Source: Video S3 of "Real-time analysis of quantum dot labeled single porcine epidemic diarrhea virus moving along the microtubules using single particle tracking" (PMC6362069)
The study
The authors label porcine epidemic diarrhea virus (PEDV, a coronavirus of pigs) with quantum dots and follow single particles in living Vero cells, together with the microtubules, to measure their trajectories, speeds and types of motion in different regions of the cell.

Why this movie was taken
It is the example for the near-cell-membrane region, defined by the authors as within 1 µm of the cell membrane. Cells transiently express an EGFP microtubule marker (green). Virus carries quantum dots on its envelope (red); overlap of the two looks orange to yellow. Virus was attached at 4 °C for 30 min, then cells were imaged at 37 °C by fluorescence microscopy. Single small panel, 96 by 100 pixels, 15 frames, 4 s apart, with a printed clock from 0 to 56 s. No scale bar is seen in the frames supplied. A white circle is drawn on the frames; the text does not define it, but it presumably marks the followed particle.

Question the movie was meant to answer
How does a single labelled virus particle behave over time in the region near the cell membrane, in relation to the microtubule signal?

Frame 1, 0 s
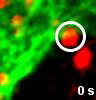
PEDV particles have been bound to a living Vero cell, and the question is how one of them moves at the cell margin, where entry would begin. The spike protein attaches this enveloped coronavirus to the cell surface. Other work indicates that PEDV is then taken up largely by endocytosis, and that vesicles carrying virus can be hauled inward along microtubules by dynein. At 4 °C virus binds but uptake is largely blocked; warming to 37 °C restores membrane traffic and motor activity, though clock zero need not be the moment of warming.

The EGFP marker shows a dense microtubule array with thick bundles running along the cell's edge, plus diffuse signal that is probably unpolymerised marker. The circled particle sits right at the border of this array: its quantum-dot signal overlaps the microtubule marker on the cell-facing side only. A second particle lies just outside the array, perhaps on a thin, microtubule-poor margin, an unlabelled neighbour or the glass. Several others overlap the array farther in.

The membrane itself is unlabelled, and overlap within a blurred spot far wider than one virion cannot show motor attachment or internalisation. The followed particle could still be on the surface or already in a vesicle; its motion must help decide.

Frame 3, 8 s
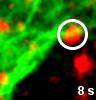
The followed virus creeps slowly along the border of the microtubule array, away from the thick edge bundle, with no sign of a fast inward run. Over 8 s it shifts by roughly a fifth of its blurred spot's width, the second 4 s step being about half the first. The neighbour outside the array drifts the opposite way, while another particle deeper in the cell stays put, so movement of the whole field cannot explain either shift.

The microtubule marker now crosses much of the virus spot, where before it overlapped mainly the cell-facing side. The virus may have moved slightly over the array, or a microtubule may have bent or grown beneath it; the second probably contributes, because marker strands nearby also rearrange. Closer overlap makes contact more plausible but does not show that dynein is engaged. Slow drift of receptor-bound virus on the membrane, or a vesicle held in cortical actin, would look similar. Particles deeper in the cell change position more, but cannot be matched reliably between frames.

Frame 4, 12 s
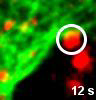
The followed virus moves outward, away from the dense microtubules, rather than being hauled into the cell. In 4 s it shifts by a little over a quarter of its blurred spot's width, slightly more than its net movement in the previous 8 s. Its overlap with the microtubule marker shrinks back to the cell-facing side, so the broader contact at 8 s did not last. The thick bundles nearby move much less, so the virus's own displacement probably explains most of this loss.

Sustained dynein transport toward the cell centre would predict the opposite direction. Receptor-bound virus wandering on a thin membrane margin fits better, as does a vesicle loosely held in cortical actin; a brief kinesin-driven run on a faint microtubule remains possible. The neighbour outside the array shifts a little toward the cell while the followed virus moves out, so the two approach each other, their gap narrows by about a quarter, and whole-field drift is not the cause. One outward step cannot separate random from directed motion, or show whether the virus has been internalised.

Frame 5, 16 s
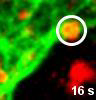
The followed virus reverses and moves toward the cell by about half its blurred spot's width, its largest step so far, more than undoing the outward shift of the previous 4 s. It now lies over the array's border, and the microtubule marker overlaps nearly its whole spot. The thick edge bundle and a small particle beside it barely move, so the virus has probably travelled onto the array rather than been reached by it.

Inward motion with fuller overlap is what early dynein transport would give, so that option gains some weight. A single reversal fits equally well with receptor-bound virus wandering on the membrane, a vesicle jostled in cortical actin, or opposing motors on one vesicle. A short run and pause would be hidden between frames 4 s apart.

The neighbour outside the array apparently moves away, nearly doubling the gap, so the two particles are not carried together. Internalisation remains unresolved.

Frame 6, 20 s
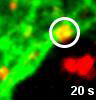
The followed virus moves again, but mainly along the border of the microtubule array toward the thick edge bundle, with little gain in depth. It shifts by about 0.4 of its blurred spot's width in 4 s, while the edge bundle and the small particle beside it move much less. The microtubule marker now matches or exceeds the quantum-dot signal over most of the spot, leaving only the outward rim poor in marker.

This path would suit a motor pulling a virus-containing vesicle along edge microtubules. The growing overlap is weaker support than it looks, because the marker brightens across the whole array in the same 4 s, so focus or brightness probably contributes. Receptor-bound virus sliding along the membrane, or a vesicle moving in cortical actin, could follow the same path. Internalisation is still undecided.

The neighbour now has two lobes, so treating it as one particle was probably wrong: it may be several virions or a cluster, making the earlier gap changes unreliable.

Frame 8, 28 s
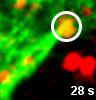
The followed virus moves into the array and then sideways, rather than continuing toward the thick edge bundle. It first steps inward by about a fifth of its blurred spot's width, then a similar distance mostly along the border, away from the bundle. This turn weakens the earlier suggestion of guidance along one edge microtubule. Inward transport followed by switching to another track remains possible, but wandering of receptor-bound virus or of a vesicle in cortical actin fits as well.

The microtubule marker covers nearly the whole spot at 24 s, then weakens relative to the quantum dots by 28 s, remaining strongest on the bundle-facing side. The nearby array dims too, so local rearrangement or a focus change may contribute, and this need not mean detachment.

The small particle on the edge bundle, if it is the same one, backs away along the bundle by most of a spot width at 24 s, then returns about half that distance by 28 s, as a vesicle with opposing motors might. Beyond the array, the neighbour separates at 24 s into two spots, confirming at least two particles or clusters. One takes steps at least as large as the followed virus's where no microtubule marker is detectable, while its partner hardly moves, so movement this size does not require visible microtubules. Internalisation remains undecided.

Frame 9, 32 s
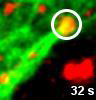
The followed virus nearly pauses: it moves inward by only about a tenth of its blurred spot's width, close to its smallest 4 s step, seen early in the record. This slowing follows several larger steps in changing directions, so sustained dynein transport is not evident. The virus may be tethered, held in cortical actin or balanced between opposing motors; a short move and return between frames would also look like a pause.

The microtubule marker remains strongest on the spot's bundle-facing side and lines up with the end of the edge bundle. Contact there persists with little movement, so proximity to a bundle does not by itself produce transport.

The small particle on that bundle, if it is the same one, shifts along it toward the followed virus by nearly half of that virus's spot width, a second step in the same direction, which would suit motor movement along microtubules. Beyond the array, one neighbour apparently moves about half a spot width away from the followed virus, and the pair merges into one blurred signal. Internalisation remains undecided.

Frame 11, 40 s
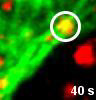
The followed virus makes a short out-and-back move along the array's border, so the cell is still not hauling it steadily inward. By 36 s it shifts about a quarter of its blurred spot's width toward the edge bundle, then reverses roughly three-quarters of that by 40 s. Reversing motors, a tether or cortical actin confinement could each do this.

Microtubule marker brightens over the spot and evens out, now reaching the side away from the bundle as strongly as the bundle-facing side, despite little net displacement. Microtubules have probably rearranged around the virus, as the edge bundle also resolves into two strands, though focus may contribute. Rising overlap is therefore weak evidence for transport.

The small particle on the bundle, if the same one, advances again toward the followed virus, by nearly a full spot width by 36 s and about a third more by 40 s, more than halving their separation. Its successive steps since 24 s all point the same way and total about 2.2 spot widths in 16 s, which strengthens the case for a motor-driven run and shows the kind of progress the followed virus lacks. Beyond the array, the two neighbours appear to part, one moving about three-quarters of a spot width, so large steps also occur without detectable microtubules. Internalisation remains undecided.

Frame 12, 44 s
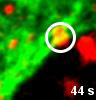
The followed virus makes its largest step so far, about two-thirds of its blurred spot's width in 4 s, yet the cell still does not draw it inward. It moves along the border toward the edge bundle and partly outward. An upper particle inside the array shifts roughly a third as far and the outside neighbour moves differently, so field drift cannot explain the whole step.

This faster move beside the bundle would suit a brief motor run, probably along a peripheral microtubule. Receptor-bound virus jumping along the membrane, or a vesicle released from cortical actin, fits too. The microtubule marker still overlaps most of the spot but is lost from its outward rim, consistent with the virus shifting toward the array's edge.

The small particle on the bundle is no longer separately visible; it may have merged with the followed spot, left focus or moved away, so its proposed run cannot be tested further. Internalisation remains undecided.

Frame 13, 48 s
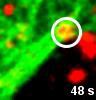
The followed virus turns back: it retraces along the border of the microtubule array, away from the thick edge bundle, by a little under half its blurred spot's width, undoing most of its previous large step. The broad peripheral bundle now trails behind it and looks more continuous, reaching right up to the spot. The upper particle inside the array barely moves, so this is not field drift.

Such a near-direct reversal argues against one sustained run. Opposing motors on a vesicle beside a peripheral microtubule could produce it, but so could receptor-bound virus sliding back along the membrane, or a particle returning within a tether or cortical actin.

Microtubule marker covers most of the spot again, with only the outward rim poor in it. The array's margin along the bundle has also spread slightly outward, so microtubule rearrangement may contribute to the overlap; the marker brightens deeper in the cell too, so focus probably adds to this.

Beyond the array, a faint signal gives way to a bright, compact particle. It probably came into focus or moved there, though quantum-dot blinking could also explain it. Internalisation remains undecided.

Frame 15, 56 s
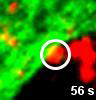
The followed virus lingers, then apparently jumps along the peripheral microtubule bundle and outward, so the movie ends without steady inward transport. Its first 4 s step is at most a fifth of its blurred spot's width, with microtubule marker across nearly the whole spot. The next is about 1.25 widths, nearly double the previous largest, while the upper particle inside the array and the array's margin hardly move.

Marker overlap then falls to the cell-facing side, as at clock zero, even though the marker brightens across the array; the virus has therefore left the dense array rather than lost its marker to dimming. Motion parallel to the bundle would suit a motor run, but the outward component and lost overlap fit receptor-bound virus, or a vesicle released from cortical actin, at least as well.

The identity of the jumping particle is uncertain. At 52 s the blurred signal of the cluster outside the array touches the followed spot, so particles could have been swapped. A faint spot also lies near the virus's former position, but the followed spot looks no dimmer and similar faint spots come and go in the array, so splitting of a cluster has little support.

Beyond the array, the compact particle joins the larger cluster's blurred signal, which does not prove physical contact. Pauses, reversals and occasional jumps dominate this record; internalisation remains unresolved.

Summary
PEDV binds the Vero cell surface through its spike. Other work indicates that endocytosis then carries it in, and that dynein and kinesin-1 move virus in both directions along microtubules, which are themselves not needed for attachment or uptake (PMC7872075). This movie catches one particle, or an unresolved cluster, at the border of the microtubule array, but not its uptake. The virus creeps along the border and steps outward (0–12 s), then moves inward until marker overlaps nearly its whole spot (16 s). It turns along the border, goes slightly deeper, turns sideways (20–28 s), and nearly pauses (32 s). A short out-and-back move follows (36–40 s), then a larger step toward the edge bundle and partly outward (44 s), most of which it reverses (48 s). It lingers (52 s), then apparently jumps about 1.25 spot widths along the bundle and outward (56 s). Until 52 s it travels about 3.6 spot widths in all but stays within a zone about 0.8 widths across; the last jump makes nearly all of its final displacement of about 1.2 widths. It ends with overlap again only on the cell-facing side.

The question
The movie answers this partly. The followed virus moves intermittently, in changing directions and within a small zone: slow drift (0–8 s), reversals (12–16, 36–40 and 44–48 s), near-pause (32 s), and one large apparent jump (56 s). It stays close to the array's border, and overlap with the microtubule marker rises and falls as the virus moves, as microtubules rearrange, and as marker brightness changes across the whole array (compare 0, 16, 28 and 56 s). Overlap therefore reports proximity, not transport. No sustained inward run appears. Border-parallel steps could be short motor runs, but surface-bound virus or a vesicle held in cortical actin could move similarly; drift, diffusion and confinement are all known for viruses on the plasma membrane (PMC2777510). Other tracking gives an average of up to about 3 min for PEDV to cross the membrane (PMC8092227), so 56 s without clear uptake is not surprising. Fifteen frames of one blurred spot, with no scale bar or membrane marker, cannot establish speed, motion type, motor attachment or internalisation, and identity in the 56 s jump is uncertain.

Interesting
1. Quantum-dot particles beyond the array separate (24–28 s), take steps as large as the followed virus's or larger (up to about three-quarters of a spot width by 40 s), and form a larger blurred signal by 56 s. Virus may move on a microtubule-poor margin or a neighbouring cell, perhaps driven by actin, or be loosely held outside the cell. The movement is fairly certain; its cause is not. Test with membrane and F-actin markers, and compare latrunculin with nocodazole.

2. The followed spot's largest apparent step (56 s) comes just after a neighbouring cluster touches it (52 s). A vesicle or surface virus may have escaped a local hold, but a particle swap is equally possible; a faint spot near the former position is weak evidence for splitting, because the followed spot does not dim. Confidence is low. Test with faster, two-colour virus imaging and an endosome marker such as Rab5.

3. A small particle on the peripheral bundle advances about 2.2 spot widths toward the followed virus in four steps along one line (24–40 s), then is no longer visible. It is the record's best candidate for motor transport, and it passes along the same bundle while the followed virus makes no such progress. Confidence is moderate, since identity between frames 4 s apart is assumed. Test with faster imaging, labelled dynein and kinesin-1, and EB3 to show which way the bundle's microtubules point.

